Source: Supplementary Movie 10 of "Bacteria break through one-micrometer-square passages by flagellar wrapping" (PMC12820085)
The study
The authors examine how Caballeronia insecticola, a gut symbiont of the bean bug Riptortus pedestris with flagella at one cell end, behaves in very narrow spaces. They built a PDMS microfluidic device (Q-1D) with straight channels about 1 µm wide and deep, mimicking a narrow passage in the host gut.

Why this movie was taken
To see the flagellar filaments directly while a cell is in a channel. C. insecticola (no mutation stated) was stained with an amine-reactive fluorescent dye that makes the filaments visible, shown in green, and suspended in liquid medium with 0.4% methylcellulose to raise viscosity. Magenta is not explained for this movie; in companion movies a magenta overlay marks the channel boundaries. Single panel, fluorescence microscopy, one frame every 12.5 ms; the printed clock runs from 0.0000 to 3.2875, in seconds. Field 32.9 × 5.2 µm; no scale bar.

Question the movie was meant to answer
How are the flagellar filaments arranged relative to the cell body in the channel, and how does the cell move, if at all?

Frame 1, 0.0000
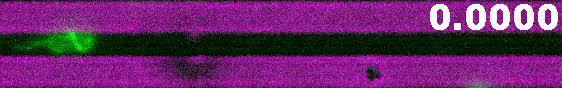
Caballeronia insecticola is a rod-shaped bacterium that swims with a tuft of helical flagellar filaments at one pole, each turned at its base by an ion-driven rotary motor. In ordinary swimming the filaments bundle and trail behind, pushing the cell. Earlier work on this symbiont in open liquid showed a second mode, in which the tuft folds back and coils around the body while still rotating, so that the cell moves with its flagellated pole in front. To colonise the bean bug, the bacterium must pass a very narrow gut passage, which the roughly 1 µm channel imitates. The experiment asks which arrangement the filaments take when the walls leave little room around the body, and whether it propels the cell through viscous medium.

One cell now occupies the channel, nearly filling its width. The dye labels surface amines, so body and filaments both fluoresce. Bright oblique bands cross the body, as expected if filaments are wrapped around it, while a fainter, tapering extension reaches about 2 µm beyond one end. That extension could be the free ends of wrapped filaments or a trailing bundle; one frame cannot identify the flagellated pole, the direction of travel, or whether the motors are turning. The channel ahead is empty.

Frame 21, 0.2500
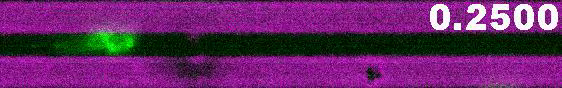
The cell is swimming along the channel, with its tapering extension trailing. It advances about 2.3 µm in 0.25 s, at a fairly steady 9 µm/s or so, without a pause or reversal. The oblique bands on the body keep changing position as it advances: one after another appears near the leading pole and passes toward the rear, at roughly 15 to 23 turns per second. The wrapped filaments are therefore probably turning around the body, driven by running motors.

The likely arrangement is a tuft anchored at the leading pole and folded back over the body, its free ends making the faint tail. A rotating helix in the thin layer between cell and wall could then drive the cell forward like a screw. The tail alone could be a conventional pushing bundle, but that would not readily explain the bands. The attachment point is unresolved. The glow of a second labelled cell beside the channel, probably in the neighbouring one, moves the same way at about 5 to 8 µm/s, so fluid flow could contribute to the displacement.

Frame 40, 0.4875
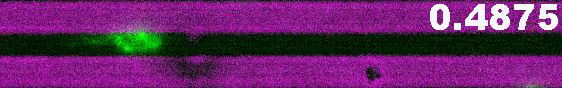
The cell keeps swimming with its filaments apparently wrapped, the tail still behind, advancing another 1.6 µm or so in about 0.24 s. Its average speed falls to nearly 7 µm/s, and to about 5 to 6 µm/s in the second half. There is no reversal or unwrapping.

The wrap turns more slowly as the cell slows. Its bands pass along the body about 22 times per second at first but only about 12 to 15 times per second by the end. One diagonal can be followed from near the leading pole at 0.4000 s to the rear third of the body at 0.4625 s, in every frame between, so the turns really do travel rearward. The trailing extension alternates between a diffuse streak and a thin, wavy strand about 2 µm long, as expected if free filament ends rotate through the focal plane.

The slowing thus goes with slower filament rotation, from lower motor torque or a higher load on the motors. The neighbouring cell keeps moving at about 7 to 8 µm/s meanwhile, so a shared change in flow or a shift of the sample is less likely. The attached pole remains unresolved.

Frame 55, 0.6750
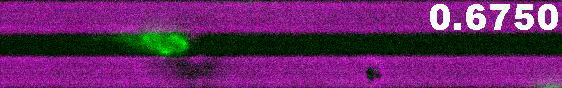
The cell keeps swimming with its wrapped arrangement intact and regains the speed it had lost. It advances another 1.6 µm or so in 0.19 s, at about 6 µm/s in the first half and 10 µm/s or more in the second.

The wrapped filaments slow and then speed up with the cell. At first they turn only about 7 to 9 times per second: a single diagonal band slides from just behind the leading pole at 0.4875 s to the rear of the body at 0.6000 s, visible in each frame between. It moves more than 1 µm back along the body and about 0.4 µm back in the channel while the pole moves on. The next turns pass faster, reaching about 22 per second by the end. Rearward travel at the slow rate cannot be an artefact of sampling, and the smooth acceleration suggests the fast turns go the same way. Such turns push fluid back and the cell forward, so the slow spell was probably a drop in filament rotation.

The tail still trails about 2 µm, alternating between faint separate strands and a diffuse streak, so the free ends probably do not stay tightly bundled. The attached pole remains unresolved.

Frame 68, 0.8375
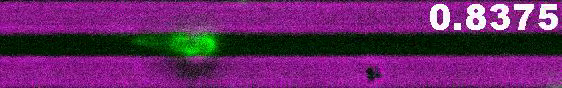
The cell is still screwing its way along the channel with its filaments apparently wrapped, and it briefly swims faster than before. It gains about 1.7 µm in 0.16 s, at about 13 µm/s in the first half and 8 µm/s in the second. The wrap turns at about 24 per second throughout, so this burst does not come from faster rotation: the cell gains roughly 0.5 µm per turn and then 0.35 µm. Less slip in the fluid could explain that. So could a small shift of the sample, since the cell image also drifts sideways by 0.1 to 0.2 µm as the burst begins.

The filaments now give better evidence that tail and wrap are one structure. Near 0.75 s, a wavy trailing strand runs into the oblique bands at the rear of the body, as expected if the free ends of wrapped filaments extend past it. Near the leading pole, the bands change from a V to a single diagonal and back within 50 ms, consistent with rotation at this rate. The tail later thins to a strand beside one wall, then blurs again.

No filament base is resolved, so attachment at the leading pole remains an inference.

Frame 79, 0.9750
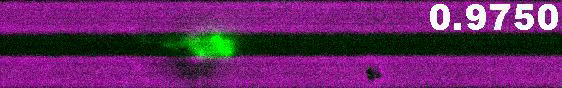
The cell is still swimming with its filaments apparently wrapped, but the preceding burst of speed has passed. It gains about 1 µm in 0.14 s, near 7 µm/s throughout and without a stop or reversal, so speed again varies while the arrangement stays the same.

The filaments keep cycling through the same pattern. A diagonal band lies close to the leading pole at 0.8875 s, sits about 0.3 µm farther back in the channel 12.5 ms later, and a similar band is again near the pole at 0.9250 s. The cycle then recurs, with bands keeping the same slant whenever a clear diagonal shows. A helix of constant handedness turning steadily around the body would do this, with successive turns appearing at the front and travelling rearward. Rotation may still outrun the sampling, so this apparent rhythm is not a measured motor rate.

The tail remains faint and trailing, its thin strand meeting the rear of the body, as expected for free filament ends. The flagellated pole is still unresolved.

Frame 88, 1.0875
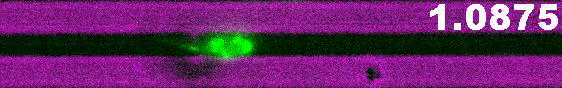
The cell picks up speed again with its filaments still apparently wrapped, advancing about 1.1 µm in 0.11 s, near 10 µm/s throughout. Like the earlier swings, this needs no change in arrangement.

The filaments now show a more regular cycle. A diagonal band slants the same way just behind the leading pole at 0.9750, 1.0125, 1.0500 and 1.0875 s, so the pattern repeats about every 40 ms, or 25 turns per second. Between 1.0000 and 1.0250 s, a band appears to pass from the pole toward mid-body, moving rearward even relative to the channel, as expected if the turning helix pushes fluid back. Successive turns lie roughly 1.3 µm apart, yet the cell gains only about 0.4 µm per cycle, so the screw probably slips in the fluid rather than biting like a solid thread. Three frames per cycle could on their own hide a different rotation, but this rate joins smoothly with the slow spell near 0.5 s, when single turns could be followed rearward.

The trailing strand sharpens and blurs but stays joined to the rear of the body, consistent with free filament ends.

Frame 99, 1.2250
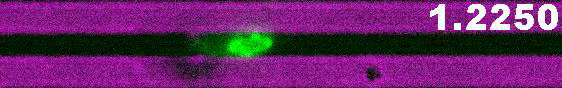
The cell keeps swimming with its filaments apparently wrapped, advancing about 1.1 µm in 0.14 s. It slows to about 7 µm/s at first, then averages nearer 9 µm/s, again without any stop, reversal or visible unwrapping.

The wrap turns a little more slowly and then recovers, in step with the cell: about 20 turns per second in the first half and 23 in the second. Its turns still travel rearward. A diagonal just behind the leading pole at 1.1375 s lies about 0.3 µm farther back in the channel 12.5 ms later, while the pole has moved forward. Similar bands stand near the pole at 1.0875, 1.1375, 1.1750 and 1.2250 s, gaps of about 37 to 50 ms, so rotation speed probably fluctuates from turn to turn.

The free ends form a thin trailing strand until 1.1125 s, then blur into a diffuse patch behind the body, probably by splaying or sweeping out of focus. No filament base is resolved.

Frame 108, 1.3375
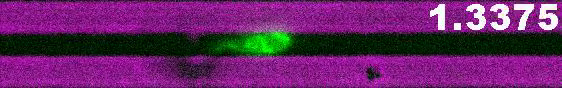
The cell keeps swimming with its filaments apparently wrapped and is back near 10 µm/s, advancing about 1.1 µm in 0.11 s with little difference between the two halves. The wrap turns about 25 times per second here, among its fastest rates so far, so the recovery probably reflects faster filament rotation.

The wrapped filaments again fit a helix driving fluid rearward. Near the leading pole, a diagonal band visible at 1.2625 s appears to lie 0.4 to 0.5 µm farther back in the channel 12.5 ms later, and another retreats by about 0.3 µm between 1.3250 and 1.3375 s, while the pole advances both times. Neighbouring turns stand roughly 1.3 µm apart with the same slant, so the helix seems to keep its shape as it turns.

The free ends, diffuse until about 1.2750 s, gather into a curved strand that joins the rear of the body by 1.3250 s. The earlier blurring was therefore reversible splaying or defocus, not loss of the trailing filaments.

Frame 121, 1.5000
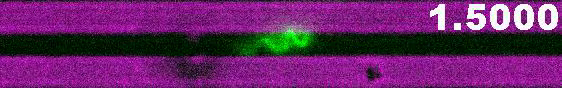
The cell keeps swimming with its filaments apparently wrapped but slows again, gaining about 1.2 µm in 0.16 s: near 8 µm/s at first, then 6 to 7 µm/s. There is still no stop, reversal or visible unwrapping.

The wrap slows along with the cell, from about 25 turns per second before to 22 and then 19. The gain per turn stays near 0.35 to 0.4 µm, so the slowing comes with slower rotation rather than extra slip. The turns still pass rearward: a diagonal band just behind the leading pole at 1.4500 s lies about 0.4 µm farther back in the channel 25 ms later, although the pole has advanced. By 1.5000 s a new band with the same slant stands near the pole.

The free ends form a thin, wavy strand joined to the rear of the body from 1.4250 s. Its visible length shortens from about 2 µm to little over 1 µm by 1.4750 s, before it blurs, probably as the ends sweep out of focus or curl closer to the body.

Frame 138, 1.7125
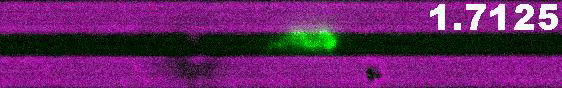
The cell keeps swimming in the apparently wrapped arrangement, and its slower pace persists: it gains about 1.5 µm in 0.21 s, near 7 µm/s throughout, with no stop, reversal or visible unwrapping.

The filament turns keep their slant and spacing at this lower speed. At 1.5375 and again at 1.6000 s, one diagonal lies near the leading pole and another about 1.2 µm behind. The helix has therefore probably kept its shape. It turns only about 18 times per second, against about 25 near 1.3 s, while the gain per turn is still about 0.4 µm, so slower rotation rather than extra slip accounts for the slowing. Whether the motors deliver less torque or meet more load is not shown.

The cell image lies against one wall and overlaps its outline by about 0.3 µm, which is more than a rigid channel should allow. The outline is a fixed picture, so this is more likely sideways drift of the sample than the cell pressing into the wall.

The free ends sharpen into a trailing strand by 1.5375 s, become wavy and nearly 2 µm long by 1.6750 s, then blur. The shortening in the last note was therefore temporary.

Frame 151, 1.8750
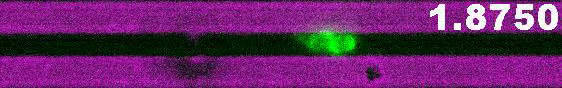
The cell keeps swimming in the apparently wrapped arrangement, advancing about 1.1 to 1.2 µm in 0.16 s. It averages 6 to 7 µm/s, with no stop, reversal or visible unwrapping.

Two successive turns now fit a helix driving fluid rearward. A diagonal near the leading pole at 1.8000 s appears about 0.4 µm farther back in the channel 25 ms later. A similar one near the pole at 1.8500 s retreats in the same way by 1.8750 s, as a new bright patch forms at the pole. The wrap turns about 14 times per second in the first half, its slowest since 0.6 s, and about 18 in the second, so slow rotation again goes with slow swimming.

The cell image moves back from the wall it overlapped, by nearly 0.2 µm, without a matching change in speed. Its distance from the marked wall is therefore a poor guide to drag here.

The free ends arch from the rear of the body as a strand nearly 2 µm long, straighten by 1.8250 s, then blur, as expected for a flexible, rotating tail.

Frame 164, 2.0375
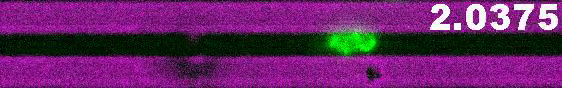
The cell keeps swimming in the apparently wrapped arrangement, gaining about 1.1 to 1.2 µm in 0.16 s. Its average is a little over 7 µm/s, slightly faster in the second half, with no stop, reversal or visible unwrapping.

The trailing ends now contribute less to the picture: a short, pointed strand at 1.9250 s fades to almost nothing by 1.9500 to 1.9875 s, returns faintly at 2.0125 s, then fades again. Forward speed does not fall with it, which fits thrust coming mainly from turns around the body. The free ends may only have left focus or curled inward, so this is not proof.

The filament turns keep their slant, and a diagonal stands just behind the leading pole at 1.9000, 1.9500, 1.9875 and 2.0375 s. The pattern thus repeats about every 45 ms, or 22 turns per second, faster than just before, and the cell speeds up slightly with it. A band shifts about a quarter of a turn per frame, always toward the rear, so these turns agree with the earlier evidence for rearward travel.

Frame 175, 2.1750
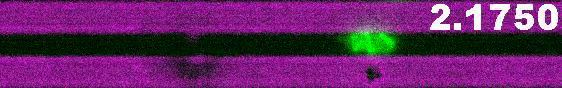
The cell keeps swimming in the apparently wrapped arrangement, gaining about 1.1 µm in 0.14 s. Its average rises slightly to about 8 µm/s, near 9 µm/s at first and then about 7 µm/s, with no stop, reversal or visible unwrapping.

The trailing ends stay inconspicuous while the cell makes this progress, which again fits thrust coming mainly from turns around the body. They are not lost, however: at 2.1500 s a short, thin strand, under 1 µm long, reaches back from the rear of the body before fading by 2.1750 s. The ends therefore probably remain present but move out of focus or curl close to the body.

The filament turns still seem to travel rearward. A crest of the wrap against the nearer wall lies about 0.25 µm farther back at 2.1000 s than 12.5 ms earlier, while the leading pole advances. Two turns with the familiar slant, about 1.1 µm apart, are clear at 2.1500 s, so the helix keeps its shape, though aliasing remains possible.

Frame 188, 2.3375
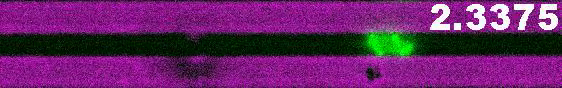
The cell keeps swimming in the apparently wrapped arrangement but more slowly, gaining about 1.1 µm in 0.16 s. That is near 6 to 7 µm/s in both halves, among its slowest sustained rates so far, with no stop, reversal or visible unwrapping.

The rearward passage of turns is easier to follow here. A diagonal near the leading pole at 2.1750 s lies farther back at 2.2000 s and reaches mid-body by 2.2250 s, when a new patch appears at the pole. That patch seems to become the next diagonal at 2.2500 s, which lies near mid-body by 2.2875 s as another patch forms. The apparent cycle is thus about 60 ms, longer than the earlier 37 to 50 ms, yet the gain per cycle remains near 0.4 µm. If the sampling is not aliasing a faster rotation, this favours slower turning of the helix, rather than extra slip, as the cause of the slowing.

The free ends remain inconspicuous behind the body.

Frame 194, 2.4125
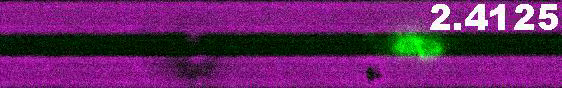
The cell keeps swimming in the apparently wrapped arrangement until 2.4000 s, gaining about 0.5 µm in 62 ms. It thus recovers to roughly 8 µm/s. Meanwhile a diagonal near the leading pole retreats by about 0.7 µm within 25 ms, then holds nearly still in the channel as the cell passes it. A new turn follows about 1 µm ahead, which again fits a rearward-travelling helix.

The cell then appears about 1 µm farther along in one 12.5 ms step, an apparent 80 µm/s. That is about ten times its usual speed and too abrupt to read as a sudden gain in helical thrust. Both ends of the body move together and the bands stay sharp and oblique, so no stretching or unwrapping accompanies the jump. The cell image shifts sideways by less than 0.1 µm, in the direction it was already drifting. A break in the recording of about 0.14 s would give the same step at normal swimming speed; a sample shift beneath the fixed outline or a flow pulse is also possible, and nothing in the field tells these apart.

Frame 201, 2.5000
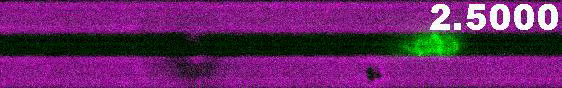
The cell keeps its forward gain and returns to ordinary swimming in the apparently wrapped arrangement. It advances about 1 µm in 0.09 s, unevenly: it hardly moves at first, steps about 0.4 µm forward by 2.4375 s, then proceeds at 7 to 8 µm/s. The whole body shares that step, so it is a second, smaller displacement like the one just before rather than a turn brightening at the pole. Two such steps only 25 ms apart probably share one cause, such as missing frames or a brief shift of sample or fluid.

The cell drifts back sideways only gradually after 2.4750 s, and not backward along the channel. Such slow sideways drift has come and gone since early in the movie, so it is no sign of recovery from a disturbance.

The filaments then give one of the clearer views of rearward travel. A crest against the nearer wall retreats steadily by about 0.4 to 0.5 µm between 2.4375 and 2.4875 s while the leading pole advances, and another diagonal lies near that pole by 2.4750 s. The wrap now turns only about 13 times per second, slow enough to follow from frame to frame. The free ends remain a faint smear behind the body.

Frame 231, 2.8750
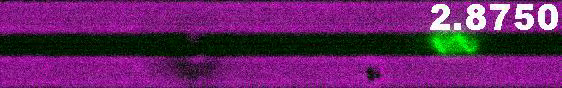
The wrapped filaments almost stop turning, and the cell stops with them. It gains only about 1.1 µm in 0.375 s: roughly 4 µm/s at first, almost nothing between 2.6250 and 2.7500 s, then about 4 µm/s. Both ends of the body hold their place during the pause.

The filament pattern slows before the cell comes to rest. The wrap turns only a few times per second from 2.5250 s, and between about 2.5750 and 2.6875 s its bands and trailing strand look nearly the same from frame to frame. This is probably a pause or near-stall of the motors; in other bacteria with a polar tuft, motors stop from time to time in every swimming mode (PMC5711944). Lower torque and a wall snag cannot be told apart. Because progress stops together with rotation, steady flow or sample drift is not what carries this cell along.

Rotation then restarts. The patch at the leading pole becomes a diagonal by 2.7625 s, and this turn can be followed rearward to the back of the body by 2.8750 s, with another about 1.4 µm ahead of it. The wrap by then turns about 10 times per second, as the cell regains speed.

The free ends show as a wavy strand from 2.5250 s. Near 2.5500 s it runs without a break into an arch over the body, the best sign so far of one continuous tuft. The strand shortens and fades as rotation resumes. No unwrapping or reversal is visible.

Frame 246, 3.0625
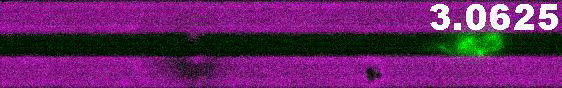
The cell has fully recovered from its near-stop and again swims at its usual pace with the filaments apparently wrapped. It gains about 1.5 µm in 0.19 s, near 7 µm/s at first and then 9 µm/s, with no pause, reversal or visible unwrapping. The stall was thus temporary, not lasting motor damage or wall attachment.

The wrap has regained speed as well, now turning about 14 times per second, slow enough for single turns to be followed in every frame. One diagonal lies roughly 0.6 µm farther back in the channel at 2.9375 s than at 2.8750 s, although the leading pole advances. Another with the same slant, at mid-body by 2.9750 s, retreats about 0.4 µm by 3.0250 s. This fits renewed thrust from the restarted helix. The cell gains about 0.55 µm per turn, somewhat more than earlier, so it now slips less for each turn.

The free ends reappear from about 2.9750 s and trail more than 1 µm behind the body by 3.0625 s, so they survived the pause.

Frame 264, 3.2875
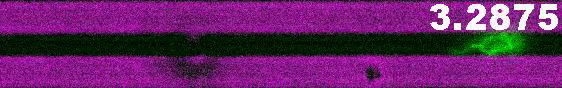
The cell ends the movie still swimming forward with its filaments apparently wrapped, gaining about 1.2 µm in 0.225 s. It moves near 7 µm/s at first, then roughly 4 to 5 µm/s, and the rear slows along with the leading pole. The wrap slows too, from about 14 turns per second to 6 to 8, so slower rotation probably causes the loss of speed.

The same-slanted diagonal clear at 3.1750 s retreats about 0.5 µm in the channel by 3.2500 s while the body advances, and it can be followed in every frame between, so these turns do travel rearward. The free ends trail more than 1 µm throughout, and at 3.2875 s a strand runs into the bands around the body, supporting one continuous wrapped tuft.

Overall, the cell covers about 25 µm in 3.3 s, including the abrupt jump, without reversing or visibly unwrapping. A rotating wrap slipping through the viscous medium probably drives this progress, and its rate rises and falls with the cell's speed. The filament base, the counter-rotation of the body and any small flow contribution remain unresolved.

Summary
Caballeronia insecticola swims by turning helical flagellar filaments with motors at one pole. In this narrow channel, one cell appears to carry its filaments wrapped around the body, with free ends trailing behind. The likely mechanism is a screw: turns of the rotating helix pass rearward in the thin fluid layer between body and wall, driving fluid back and the cell forward.

The cell covers about 25 µm in 3.29 s, averaging 7 to 8 µm/s, without reversing or visibly unwrapping. The wrap turns at about 14 to 25 per second for most of the movie, slows to 7 to 9 per second near 0.5 s, and almost stops between about 2.58 and 2.69 s. Progress nearly stops with it, between 2.6250 and 2.7500 s, and both recover by 3.0 s. A burst near 13 µm/s around 0.7 s comes without faster rotation. Two abrupt forward steps, of 1 µm just after 2.4000 s and 0.4 µm by 2.4375 s, are probably missing frames, a sample shift or a flow pulse.

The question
The movie answers most of this. Oblique bands across the body, clear at 0.0000, 2.1500 and 2.8750 s, support filaments wrapped around it. A strand runs from these bands past the rear at 0.7500, 2.5500 and 3.2875 s, suggesting one continuous tuft. The cell moves forward persistently. When the wrap turns slowly, single turns can be followed rearward in every frame, as from 0.4875 to 0.6000 s and from 2.7625 to 2.8750 s, so their direction is not a sampling artefact. Rotation and progress pause together, which supports propulsion by the rotating wrap and argues against carriage by steady flow. In a companion movie of the same study, a ΔcheA cell with its filaments trailing as a long wave advances only about 1.2 µm in a similar time.

The filament base is never resolved, so attachment at the leading pole is inferred. The rates are those of the filaments seen in the channel; body counter-rotation, and so the motor rate, is not measured. A neighbouring cell moves the same way early on, so some flow is not excluded.

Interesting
First, the turns lie about 1.3 µm apart, yet the cell usually gains only 0.35 to 0.45 µm per turn, so the wrap slips by about two thirds. Swimming speed follows rotation rate, but not in strict proportion: the gain reaches 0.5 to 0.6 µm per turn in some slower spells. Confidence is moderate, since this is one cell. Tracer beads with varied viscosity and channel width would show what sets the slip.

Second, the wrap stops and restarts without unwrapping or changing direction. Motor pauses are known in Pseudomonas putida, where long ones let the bundle come apart (PMC5711944). Here the walls, or the shortness of the pause, may hold the wrap in place. The pause is clear; its cause is a guess. Many cells, and comparison with open liquid, would test this.

Third, forward speed does not fall when the trailing ends fade, as from 1.9500 to 1.9875 s. The wrapped portion may supply most thrust. Confidence is low, since the ends may only leave focus. Three-dimensional imaging, or shortening filaments by mild shear, would test this.

